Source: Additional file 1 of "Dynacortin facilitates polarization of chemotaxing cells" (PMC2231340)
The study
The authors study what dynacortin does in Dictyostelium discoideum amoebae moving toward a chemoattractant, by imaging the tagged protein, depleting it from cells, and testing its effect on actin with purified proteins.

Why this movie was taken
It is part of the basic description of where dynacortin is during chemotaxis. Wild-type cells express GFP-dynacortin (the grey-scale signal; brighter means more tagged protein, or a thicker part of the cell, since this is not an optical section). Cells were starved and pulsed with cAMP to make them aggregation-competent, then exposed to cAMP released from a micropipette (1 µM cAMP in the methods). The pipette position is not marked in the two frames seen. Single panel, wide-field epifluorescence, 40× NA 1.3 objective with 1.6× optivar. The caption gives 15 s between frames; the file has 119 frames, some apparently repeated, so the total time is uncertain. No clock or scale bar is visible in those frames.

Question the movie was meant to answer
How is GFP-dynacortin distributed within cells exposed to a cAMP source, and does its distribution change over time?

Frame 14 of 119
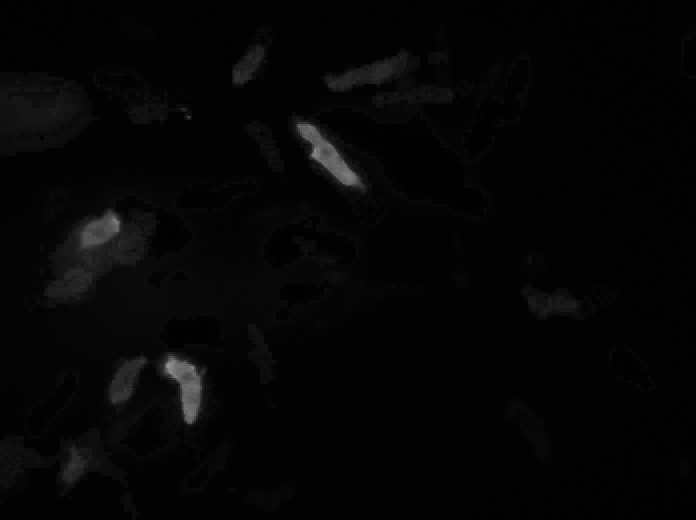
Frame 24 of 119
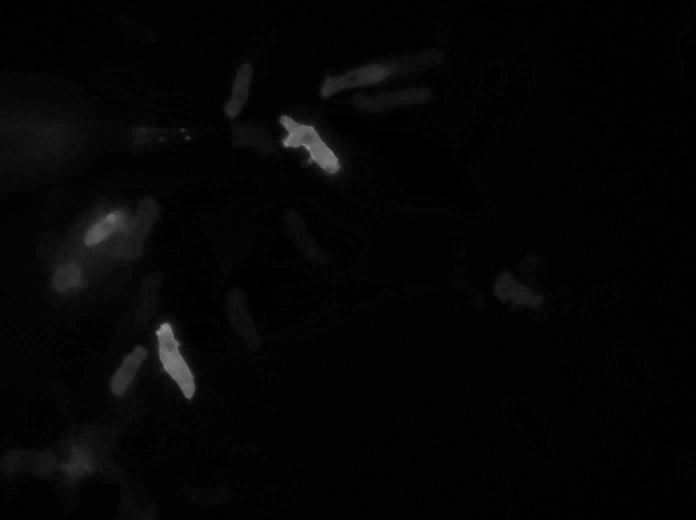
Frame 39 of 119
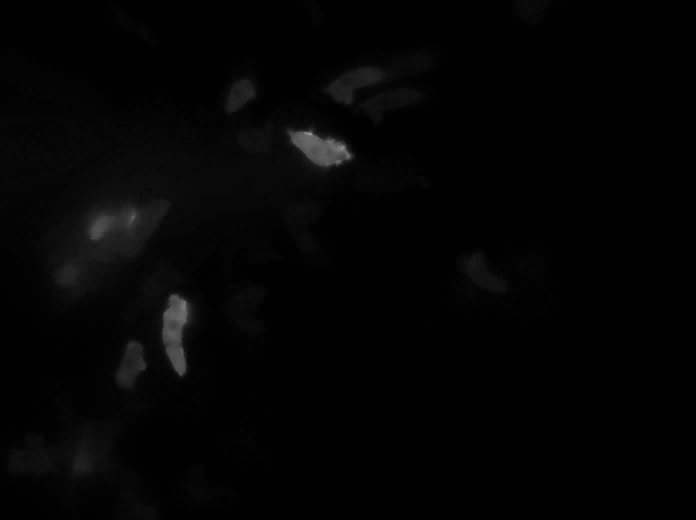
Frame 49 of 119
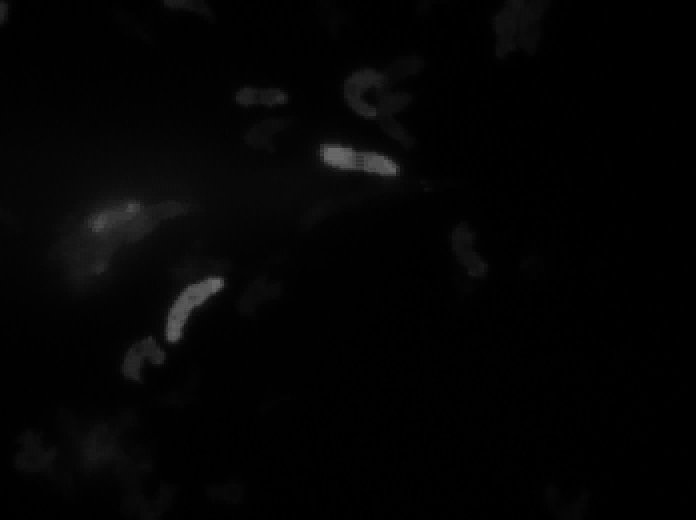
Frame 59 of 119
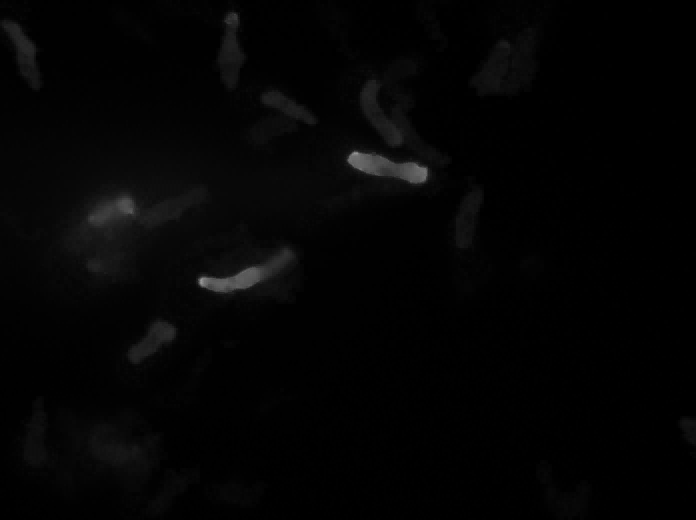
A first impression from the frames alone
The cell that reversed polarity had already lost a clean single front before the source moved. Seen: by frames 21-27, before the pipette move at about frames 29-30, this cell shortens and its tip-facing end breaks into several projections. After the move its former rear pushes out, and by frames 49-51 it crawls the opposite way. Most neighbours with one intact front steer from a corner or flank. Known: receptor occupancy near a source can approach saturation, and polarized Dictyostelium cells often turn rather than reverse. Inference: local cAMP near the tip may have weakened or split the front, making the axis easy to overwrite. This competes with the simpler idea that the cell reversed because the new tip lay directly behind it. Fronts near the source stall or turn ragged again around frames 67-72, which fits loosely. Only one cell reversed clearly.

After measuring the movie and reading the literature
Amoeba stalls, frays, then reverses toward relocated attractant
One amoeba of eight scored stopped, shortened and split its front close to an attractant pipette, then crawled back rear-first once the pipette reappeared almost directly behind it, but a single cell cannot show whether the frayed front or the direction of the new signal caused the reversal.

The test that would decide this cannot be run: no cell with an intact front was challenged from directly behind, so the angle of the new signal and the prior fraying of the front are confounded in one cell.

A starved Dictyostelium cell normally keeps a stable front. When an attractant source moves, it may steer that front round or build a new one elsewhere. One of eight cells scored here clearly swapped ends.

The events themselves are real. The bright central cell is about 95 px long at frames 16-17, 79 px at frame 24 and 73 px at frame 27, and its leading edge stops advancing at about frame 24. Two front lobes appear from frame 21 and a clear split at frame 24. The relocated pipette appears at frames 28-30. The old rear bulges at frame 36, protrudes by 39-40, and the cell moves the other way by 47-51.

Three findings weaken the proposed cause. The first pipette had already shifted about 28 px by frames 14-17. A dim cell lay between this cell and the tip and looked almost in contact when the front split. And the same cell had an equally lobed front at frames 11-12 and recovered. Stall and shortening are better evidence of lost polarity than lobes.

Direction is the leading explanation. This cell had the new tip most nearly behind it, 152-154 degrees, ranking first in 99% of draws when my hand marks were varied. None of the other seven, at 18-125 degrees, clearly reversed. A lower cell forked its front at or after the move and turned using one lobe, at a smaller angle. At the second relocation the central cell, at roughly 49-65 degrees, put out a lobe from its front region, in a crowded patch.

One measurement goes the other way. Three unfrayed cells also had their rear nearer the new tip, and none of the three reversed. Their angles were smaller, about 111-116 degrees, but the uncertainty ranges meet. Weakened polarity may therefore have helped.

Saturation is unsupported: nothing reports receptor occupancy, and a cell closer to the tip kept one main front until the move.

None of four other movies contains a comparable relocation. The paper uses this movie for protein localisation, and Figures 1, 2 and 4 and the passages read do not report the reversal. That weak polarity eases reversal is known in neutrophil-like cells (PMC8595366). I put angle as main cause at about 50% and joint action with reduced polarity at about 30%. It is an illustration, not a finding.

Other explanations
1. Reduced polarity on arrival (stalled, shortened), whatever its cause, acted jointly with angle: about 30%. For: 96 to 68 px before the rear bulge; 0 of 3 unfrayed cells with the rear nearer the new tip reversed; weakly polarised slow HL60 cells reverse more readily (PMC8595366). Against: n = 1, confounded; the upper-left cell also shortened and turned from its flank (about 77 degrees).
2. The reader's specific version, near-saturating cAMP weakened the front: about 10%. For: split precedes the main move, front about 46 px (roughly 12 um) from the tip area. Against: no cAMP measurement; the cell at about 23 px kept one main front until after the move; wild type is reported to chemotax in high-range gradients (PMC8362602).
3. Other or chance reversal: about 10%.
On the cause of the split (separate from the reversal): contact with the dim neighbour, or following the earlier source shift, about 50% that one contributed; ordinary pseudopod splitting is also live, since f11-12 looked similar and recovered. Compression artefact is rejected for the main event, though f25-29 outlines are coarse.

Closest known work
Nearest: PMC8595366 (opened, passages). Weakly polarised and slow HL60 cells reverse when the rear is optogenetically stimulated, strongly polarised rears are refractory. Same: prior polarity predicts reversal. Differs: neutrophil-like cells, 1D channels, optogenetic input, no front splitting near a point source. It notes U-turns of polarised neutrophils and cites gradient-flip work including Dictyostelium.
PMC3096608 (opened, passages): model reorients when the source moves, with de novo pseudopods in steep gradients; simulation.
PMC8362602 (opened, passages): wide-range cAMP chemotaxis; bears on saturation only.
PMC7465517 (opened, passages): stable polarity axis in starved Dictyostelium, rear patches usually too weak to protrude.
PMC7066204 (abstract only): receptor saturation abolishes spatial sensing.
From memory, a lead only: micropipette repositioning and polarity reversal in Dictyostelium were described in the 1980s and around 2008; a check searched and did not find it.
Left as new: only one unreplicated Dictyostelium cell in which stall and front splitting preceded a reversal.

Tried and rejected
Lobe count as a unique marker: f11-12 scores as high. "Rear nearer the new tip" as a sufficient rule: 3 other cells meet it and did not reverse. Automatic tracking of the upper-left cell merged with neighbours from f24, discarded; images used. Automatic gap to the dim neighbour gave no usable value. Automatic tip position after f23 was contaminated by cells; images used. Dynacortin end-to-middle ratio as a polarity marker: noisy and thickness-confounded.

